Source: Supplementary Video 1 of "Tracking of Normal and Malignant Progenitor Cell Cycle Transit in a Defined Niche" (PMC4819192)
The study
The authors build a single lentiviral vector, Fucci2BL, carrying two fluorescent cell cycle probes, and use it to follow live normal and chronic myeloid leukemia progenitor cells on a stromal layer.

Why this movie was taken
It is part of testing the reporter in a cell line before using it in patient cells. Human 293A cells stably express mVenus-hGem(1/110) (green, marks S/G2/M) and mCherry-hCdt1(30/120) (red, marks G1); both together appear yellow (G1/S). Time-lapse confocal imaging with a 10x objective. Four panels show the same field: top left, merge of all channels; top right, Channel 1 (green); bottom left, Channel 2 (red); bottom right, Channel 3 (phase contrast, by its appearance). No clock is printed; the methods give one image every 15 min for the progenitor co-cultures, and it is not stated separately for 293A cells. 113 frames. Scale bar 50 µm.

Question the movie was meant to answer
How do the red and green signals in individual 293A cells behave over time, where in the cell are they, and do the cells look normal?

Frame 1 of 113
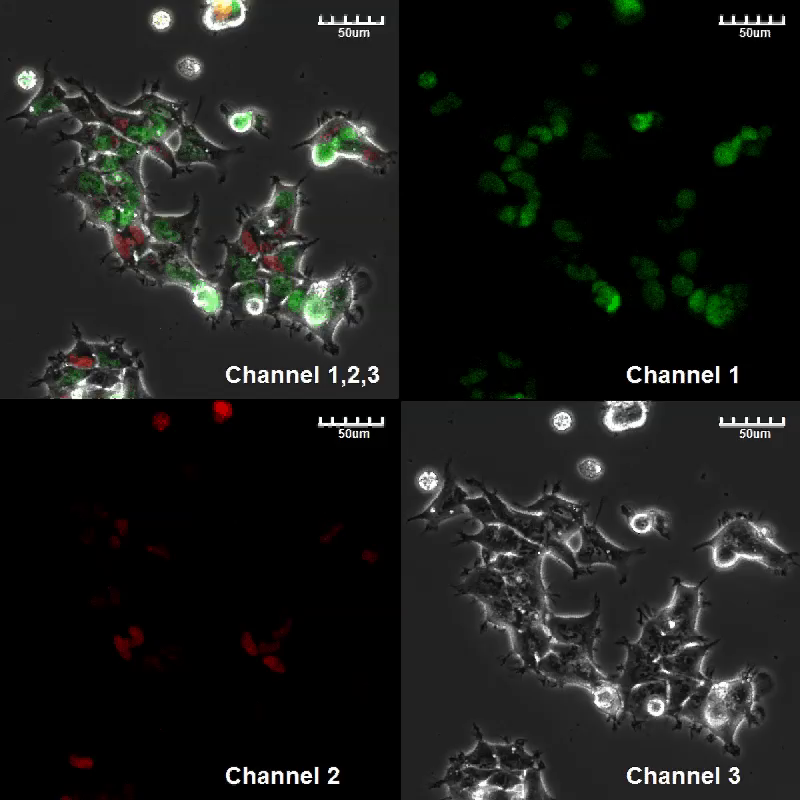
These 293A cells, an adherent human kidney-derived line, carry a readout of the proteolysis that drives the cell cycle. From other work, SCF-Skp2 destroys the Cdt1 fragment once S phase begins, so mCherry-hCdt1 builds up in G1. APC/C destroys the geminin fragment from late mitosis through G1, so mVenus-hGem accumulates through S and G2 and lasts until division. The movie tests whether each cell passes through these states in order while growing and dividing normally.

The population is asynchronous at the start. Neighbours within the same island hold different reporters, and more cells carry mVenus-hGem (S/G2/M) than mCherry-hCdt1 (G1). In flat cells, both signals fill compact oval areas inside a dark cell body, as expected for nuclear proteins. Cells with little of either signal may be in early G1, before Cdt1 builds up, or may express the reporter weakly.

The islands look healthy, with spread cells, close contacts and spiky protrusions at free edges. Several rounded, phase-bright cells at the island margins hold strong mVenus-hGem, so they are probably entering or in mitosis, although rounding also concentrates signal. Isolated round cells, one with mCherry-hCdt1, may be loosely attached or dying. Overlapping reporters in the rounded group at the upper edge could mean G1/S, or simply stacked cells.

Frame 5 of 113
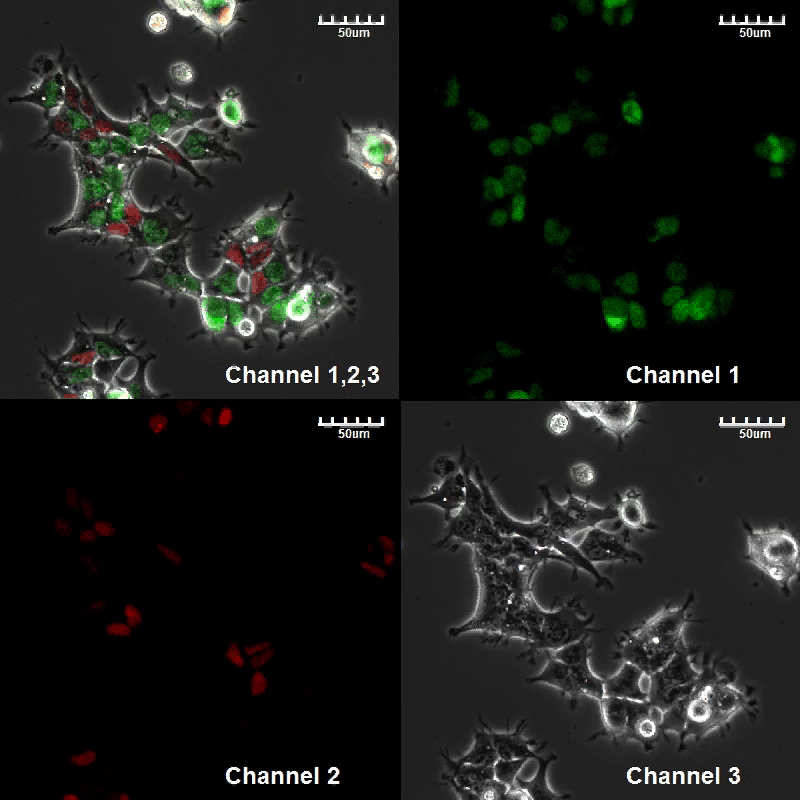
Over these four intervals the cells rearrange faster than they change cell cycle state. They pull on one another and extend and retract spiky protrusions at free edges. The two central islands close up along their shared lower border, while the small separate group draws into a compact cluster. Most nuclei keep one reporter throughout, and no clear division or switch from one reporter to the other is visible.

The clearest reporter change is in the upper arm, where several dim nuclei now show more distinct mCherry-hCdt1, probably because early G1 cells are accumulating it, although nuclei moving into focus could add to this.

The rounded mVenus-hGem cell at the lower junction flattens without visibly dividing or losing its signal, so my suggestion of mitosis there looks wrong; it probably re-spread in S/G2. The isolated mVenus-hGem cell remains rounded and has reached the island's tip. In the uppermost group the reporters now lie largely in separate nuclei, favouring stacking over G1/S overlap.

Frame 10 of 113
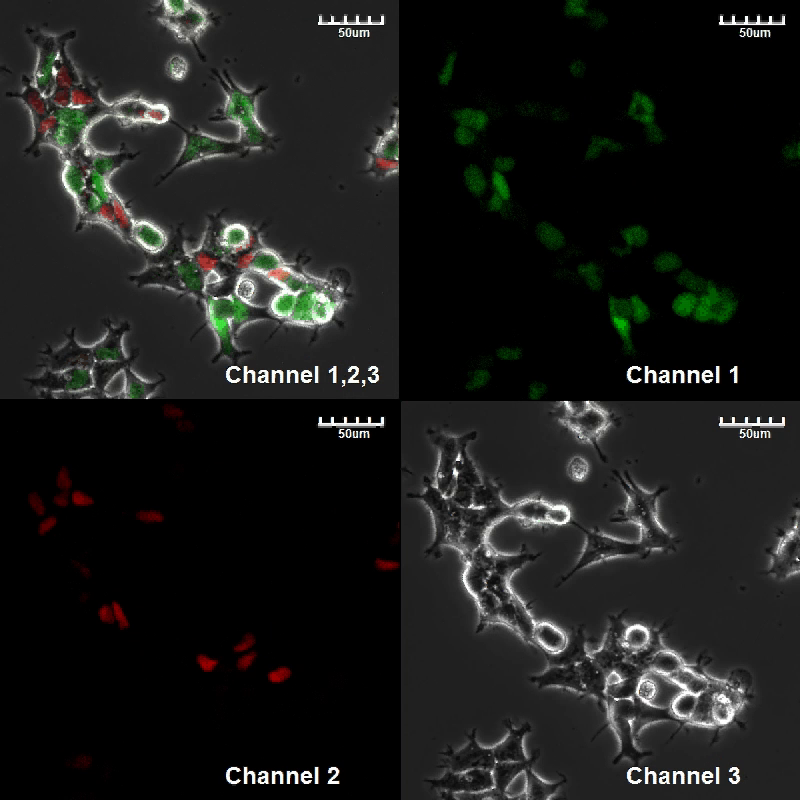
The islands thin into strands while several of their cells divide. Both rounded mVenus-hGem cells in the upper arm become two-lobed at frame 9 and have lost most of their signal by 10. At the island junction, a rounded cell gives way to paler bodies at 8 and is unlabelled by 9, and a rounded cell in the left island loses its label by 10. Neighbours stay bright while each signal falls, so APC/C destroying geminin at mitotic exit is the likely cause. The arm then breaks and the left island narrows to a chain.

One flat mVenus-hGem cell leaves the arm and meets the formerly rounded mVenus-hGem cell, which has spread with its signal intact and so has not completed mitosis. Its signal, like that of the cell extending from the right island's lower edge, reaches into the cell body, so localisation is not strictly nuclear.

In the separate lower cluster, one nucleus steadily loses mCherry-hCdt1 while faint mVenus-hGem begins to show in the same outline, probably at S-phase entry. Upper-left nuclei brighten in mCherry-hCdt1, supporting G1 accumulation. Rounded cells at the lower end of the left chain and at the right island's top keep mVenus-hGem.

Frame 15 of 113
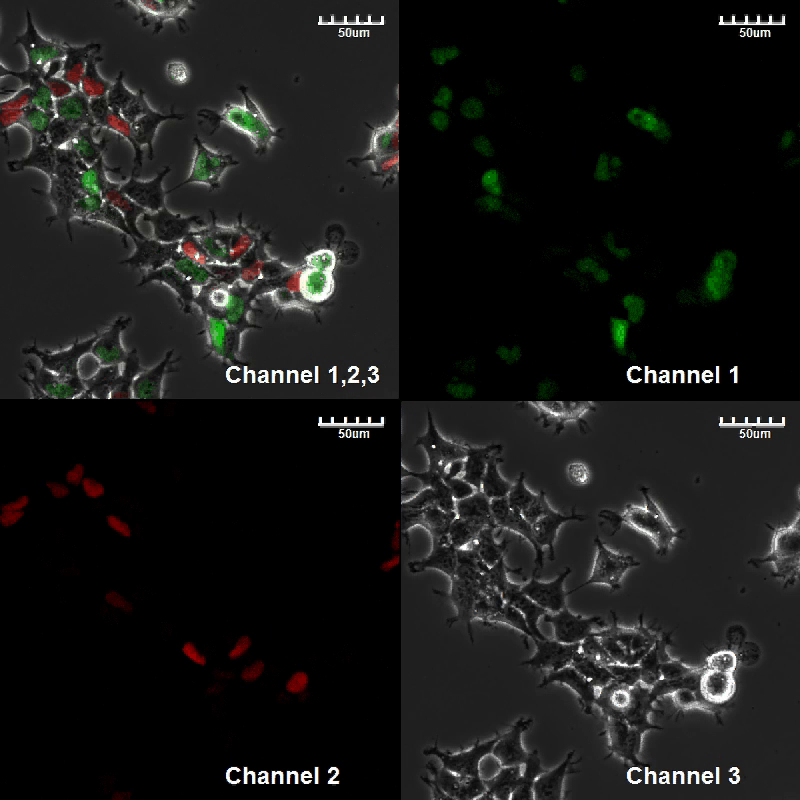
A run of mitoses continues as the islands re-spread, rejoin into a continuous sheet and regain spiky free edges. The rounded mVenus-hGem cell at the lower end of the left chain becomes two pale bodies at frame 11, and they spread without label by 12. A cell on the right island's upper edge shortens into a small doublet at 12 and is unlabelled at 13, while a bright round cell beside the right tip splits at 13–14 and fades over about three intervals. Another on the outer side of the left chain loses its label by 12. APC/C destroying geminin fits all four. In the retracted arm, unlabelled cells now lie beside its mCherry-hCdt1 cell, as expected for the earlier daughters.

Some rounding is reversible. The cell at the right island's top re-spreads with mVenus-hGem intact, and the separate pair rounds one after the other, then flattens together, still labelled. At the right tip, two mVenus-hGem cells remain rounded.

In the lower left chain, one of two mCherry-hCdt1 nuclei loses that signal while faint mVenus-hGem appears in the same outline by 14–15, a G1/S handover. Its neighbour has started to dim.

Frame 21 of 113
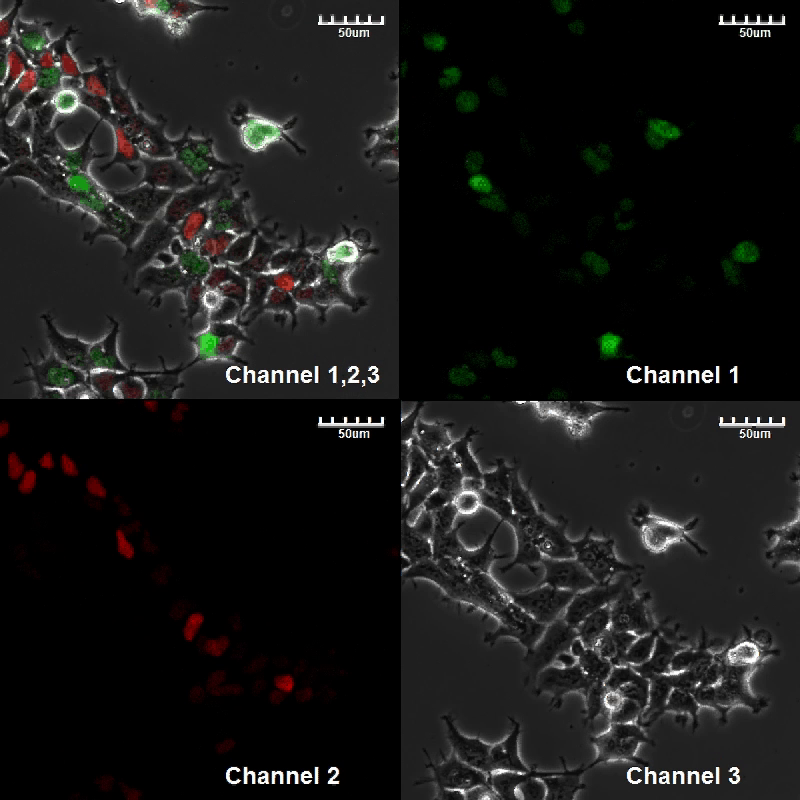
The lower-edge mVenus-hGem cell goes through the clearest mitosis so far. It rounds up beside its brighter neighbour at frame 18, stretches into a two-lobed column at 19 as its signal fades, then gives way to small, pale bodies next to the older round cell. The neighbour stays bright throughout, so bleaching or a field-wide focus shift cannot explain the loss. In the upper left, one of two rounded mVenus-hGem cells becomes a pale doublet at 20 and is unlabelled by 21; the other is still round and labelled.

Early G1 follows these divisions. The two small cells left by the earlier division beside the right tip both begin to show mCherry-hCdt1 by 17–19, and faint mCherry-hCdt1 nuclei appear among other unlabelled cells of the right island and bridge. In the lower left chain, the second mCherry-hCdt1 nucleus runs the other way: it fades by 17–18 and leaves faint mVenus-hGem, fitting S-phase entry.

Rounding alone still doesn't identify mitosis: at the right tip one mVenus-hGem cell re-spreads with its signal intact while its partner stays round, and the separate pair repeatedly changes shape without losing mVenus-hGem.

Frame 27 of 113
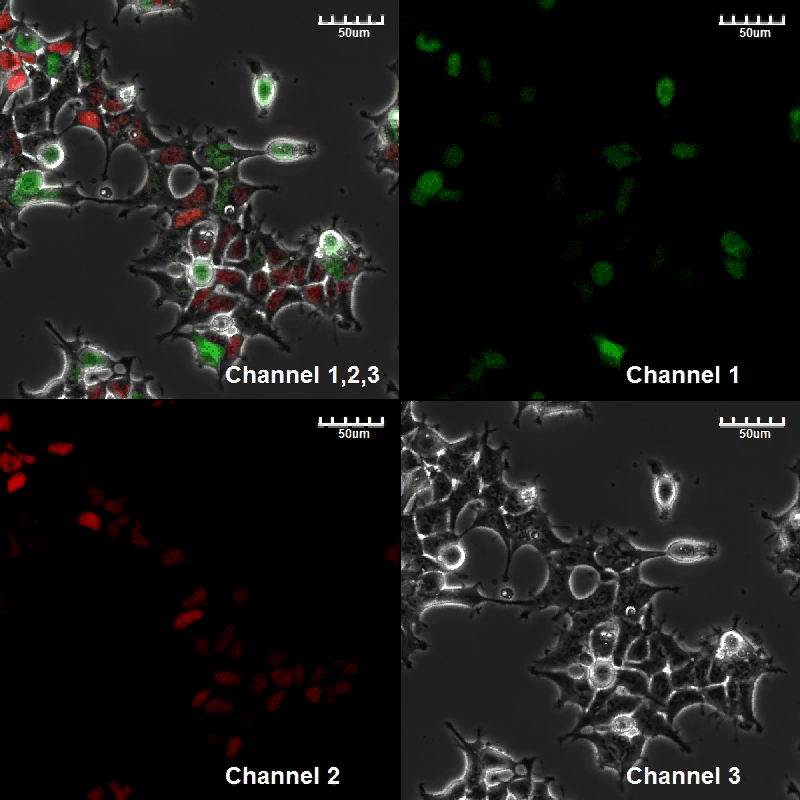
Several cells are finishing mitosis while the right island moves further into G1. The rounded mVenus-hGem cell in the upper left, my earlier candidate, becomes a two-lobed, dim doublet within one interval, then flattens over the next two. In the lower-left cluster a cell rounds with strong signal at frame 25 and is a crisp, touching pair at 26, each half keeping some mVenus-hGem that is gone at 27. Such rapid loss at division fits APC/C destroying geminin, with some reporter surviving cytokinesis.

In contrast, mCherry-hCdt1 builds up gradually in many right-island nuclei, strengthening the idea that the formerly unlabelled cells were in early G1. Above the bridge, one flat nucleus does the reverse: its mCherry-hCdt1 fades steadily while weak mVenus-hGem remains in the same outline, leaving mVenus-hGem almost alone by 27. This is a G1/S handover. The brightest nucleus near the right tip also dims, but without a clear mVenus-hGem rise.

The separate pair comes apart without dividing, both cells keeping mVenus-hGem; one attaches to the island. The bridge retracts into a thin strand, opening gaps. A central right-island mVenus-hGem cell has rounded and stays labelled.

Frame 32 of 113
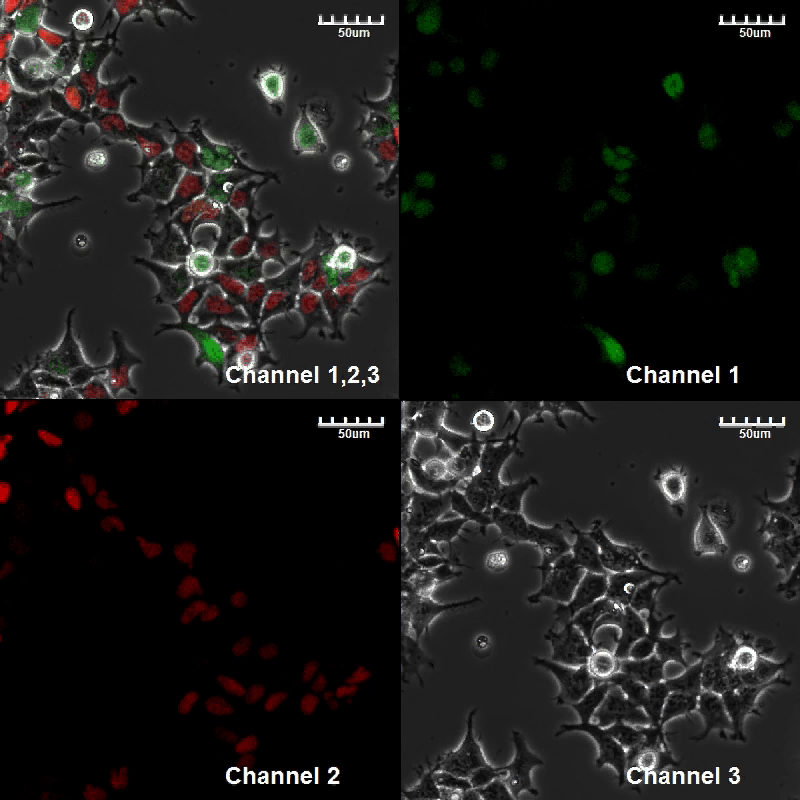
Divisions continue while G1 advances around them. The rounded mVenus-hGem cell on the inner edge of the left island becomes a pale doublet within one interval and flattens by the next, again fitting rapid geminin destruction by APC/C. In the lower-left cluster, a round mVenus-hGem cell splits into two dimmer bodies at frame 30 and their label is nearly gone at 31. In the upper left, one round labelled cell at 31 is a weakly labelled pair at 32, a fresh division.

In contrast, mCherry-hCdt1 strengthens gradually in many right-island nuclei and along the upper bridge, as expected if Cdt1 accumulates during G1. One elongated nucleus on the right island's left side instead loses about half its mCherry-hCdt1 while weak mVenus-hGem stays in the same outline, so it is probably entering S phase.

The central rounded mVenus-hGem cell stays round and labelled throughout, unlike cells that divide quickly, so it may be delayed in mitosis or merely loosely attached. Near the top of the right island, a spread cell holds mVenus-hGem in several lobes; not every nucleus looks normal.

The lower tether between the islands snaps and retracts, while the cell tethered to the right island's upper edge detaches with mVenus-hGem intact.

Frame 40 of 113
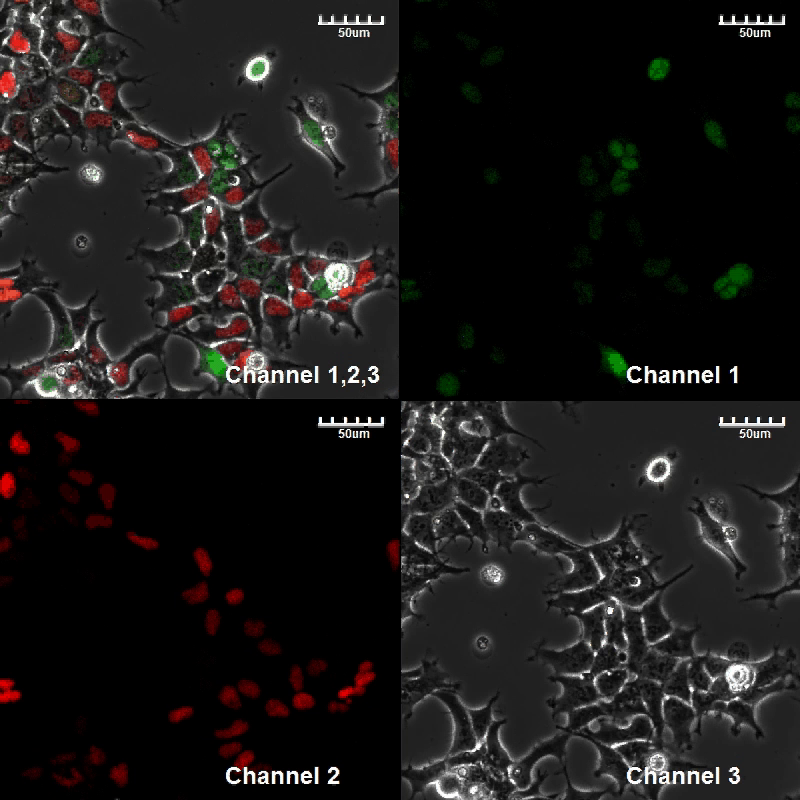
The centrally rounded mVenus-hGem cell finally completes mitosis: after staying round and labelled for about ten intervals, it gives way to pale, paired bodies at frame 35 that flatten at once. The timing fits delayed mitosis followed by rapid APC/C destruction of geminin, not the loose attachment I had considered. In the upper left another round cell splits into a weakly labelled doublet at 35 and loses its label over the next interval or two, and the earlier pair there has re-spread without distinct mVenus-hGem.

Around them, the right island is splitting into two states. Many nuclei keep strong mCherry-hCdt1 (G1), while others carry faint mVenus-hGem. One of these is the elongated nucleus on the left side, which finishes losing mCherry-hCdt1 by 36–37 and keeps weak mVenus-hGem, completing its handover. In the upper left, one flat nucleus carries both reporters and loses mCherry-hCdt1 steadily while mVenus-hGem holds level, so it is in the same transition.

Lobed mVenus-hGem signal persists in two neighbouring cells at the right island's top, so the abnormal shape is not transient. The long-rounded right-tip cell stays labelled but becomes irregular. In the lower-left cluster, another mVenus-hGem cell rounds.

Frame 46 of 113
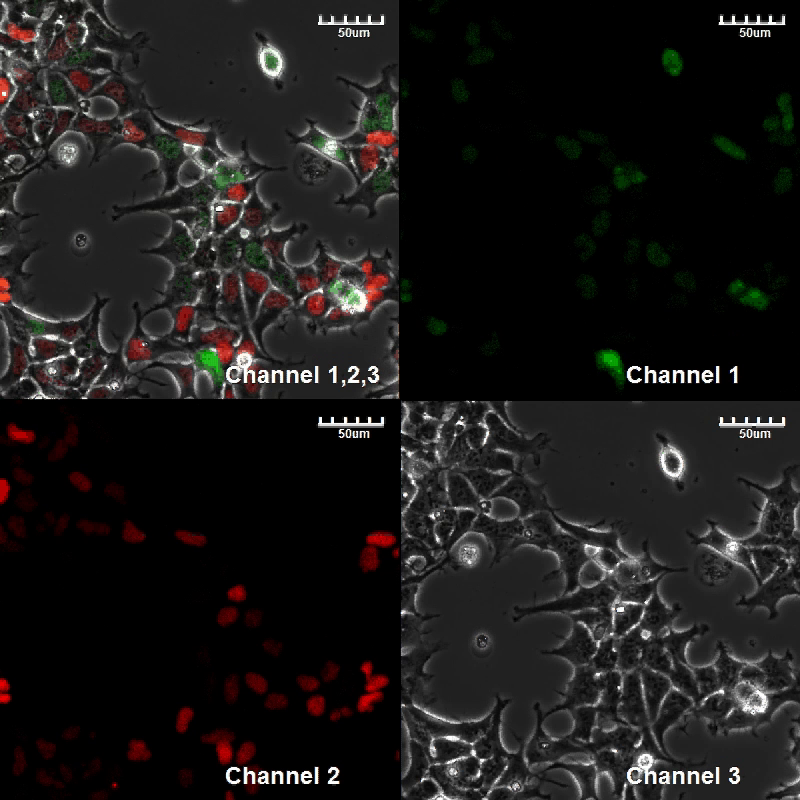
The upper of the two cells with lobed mVenus-hGem at the top of the right island enters and completes mitosis. Its lobes merge into one smooth area as it rounds, probably because nuclear envelope breakdown releases the reporter. It stays round for about two intervals, becomes a doublet at frame 44 with mVenus-hGem still in both halves, then both dim and flatten. The lobed cell just below keeps its signal. An abnormal nuclear shape therefore did not block division. The rounded cell in the lower-left cluster also gives way to pale bodies within one interval, confirming mitosis there.

S-phase entry is now better supported. The upper-left nucleus carrying both reporters loses its remaining mCherry-hCdt1 and keeps mVenus-hGem at a steady level, as expected when Cdt1 is destroyed while geminin accumulates. In the upper part of the right island, another nucleus loses mCherry-hCdt1 over about eight intervals while weak mVenus-hGem rises in the same outline.

At the right tip, two cells overlap: a phase-bright round mVenus-hGem cell, increasingly granular, lies over a spread cell with lobed mVenus-hGem. Their mixed signal looks patchy, but neither divides.

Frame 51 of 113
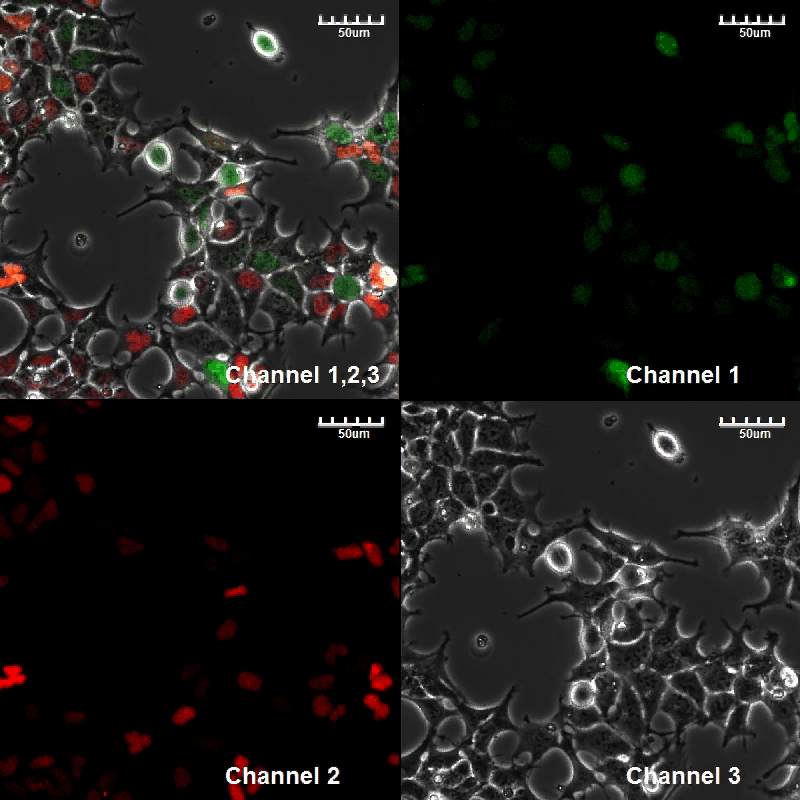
The clearest cell cycle event is S-phase entry in a flat nucleus at the top of the bridge. Its strong mCherry-hCdt1 fades over several intervals while mVenus-hGem rises in the same outline, leaving weak overlap of both. Losing one reporter while gaining the other in a single flat nucleus fits Cdt1 destruction with geminin accumulation at G1/S, and stacking is unlikely.

Several mVenus-hGem cells along the thinning bridge and inner edge round up as the gap widens, and have not divided by this frame. They could be entering mitosis or simply pulling in, as some earlier rounding proved reversible. Beside the left lobed cells, one rounds with mVenus-hGem at frame 48 and is gone as a labelled sphere at 49, probably mitotic exit with hidden daughters. The lobed cell below the bridge is a further candidate: its lobes merge into one smooth, bright area as it rounds, repeating the earlier pre-division sequence.

At the right tip, the spread cell's lobed mVenus-hGem likewise becomes one smooth area, while the phase-bright round cell that covered it slides onto neighbouring mCherry-hCdt1 nuclei.

The granular body beside the left gap, probably a dead cell, is drawn onto the sheet's upper-left margin.

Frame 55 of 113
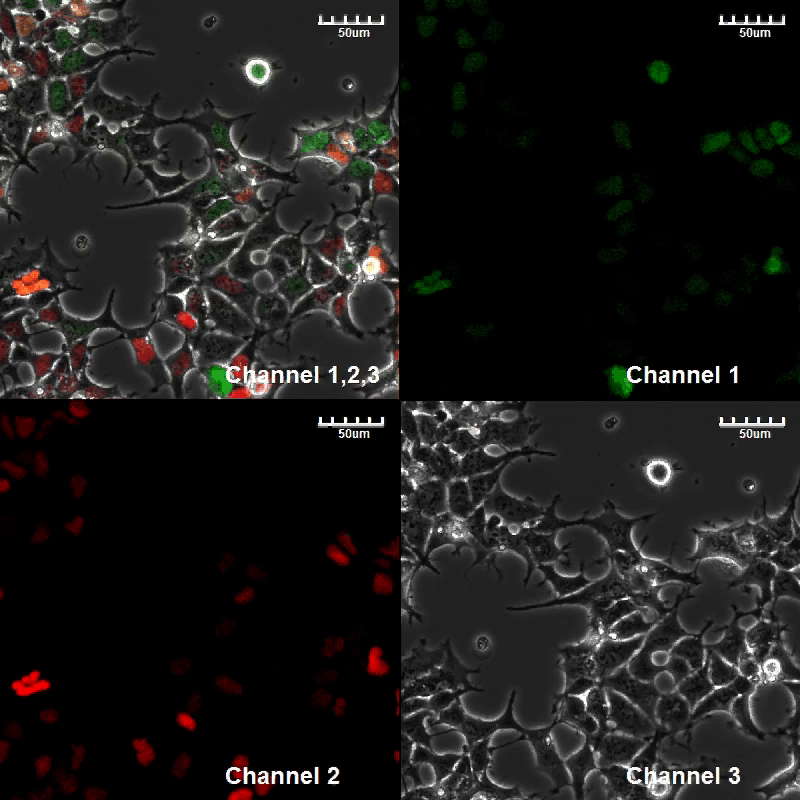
Several cells leave mitosis almost together. The rounded mVenus-hGem cell at the left of the bridge and another on the right island's inner edge each become a pale, nearly unlabelled doublet within one interval, then flatten by the next. A central right-island cell rounds over about two intervals and at frame 54 is replaced by two round bodies with only faint mVenus-hGem. The smooth right-tip cell also divides: at 54 it is two stacked bodies, each keeping some mVenus-hGem, which is almost gone at 55. All fit APC/C destroying geminin at division, so free-edge rounding here was largely mitotic. A second inner-edge cell loses its label at 54, but its daughters are hidden.

The formerly lobed cell below the bridge ends less cleanly. It shrinks to a small bright core at 54 and leaves a faint patch of mVenus-hGem at 55; aberrant division or death could explain this.

At the top of the bridge, the G1/S nucleus now keeps mVenus-hGem without visible mCherry-hCdt1, completing the handover. A nucleus on the right island's left side is partway through the same change. The isolated cell alternates between oval and round with mVenus-hGem intact, so it has not divided.

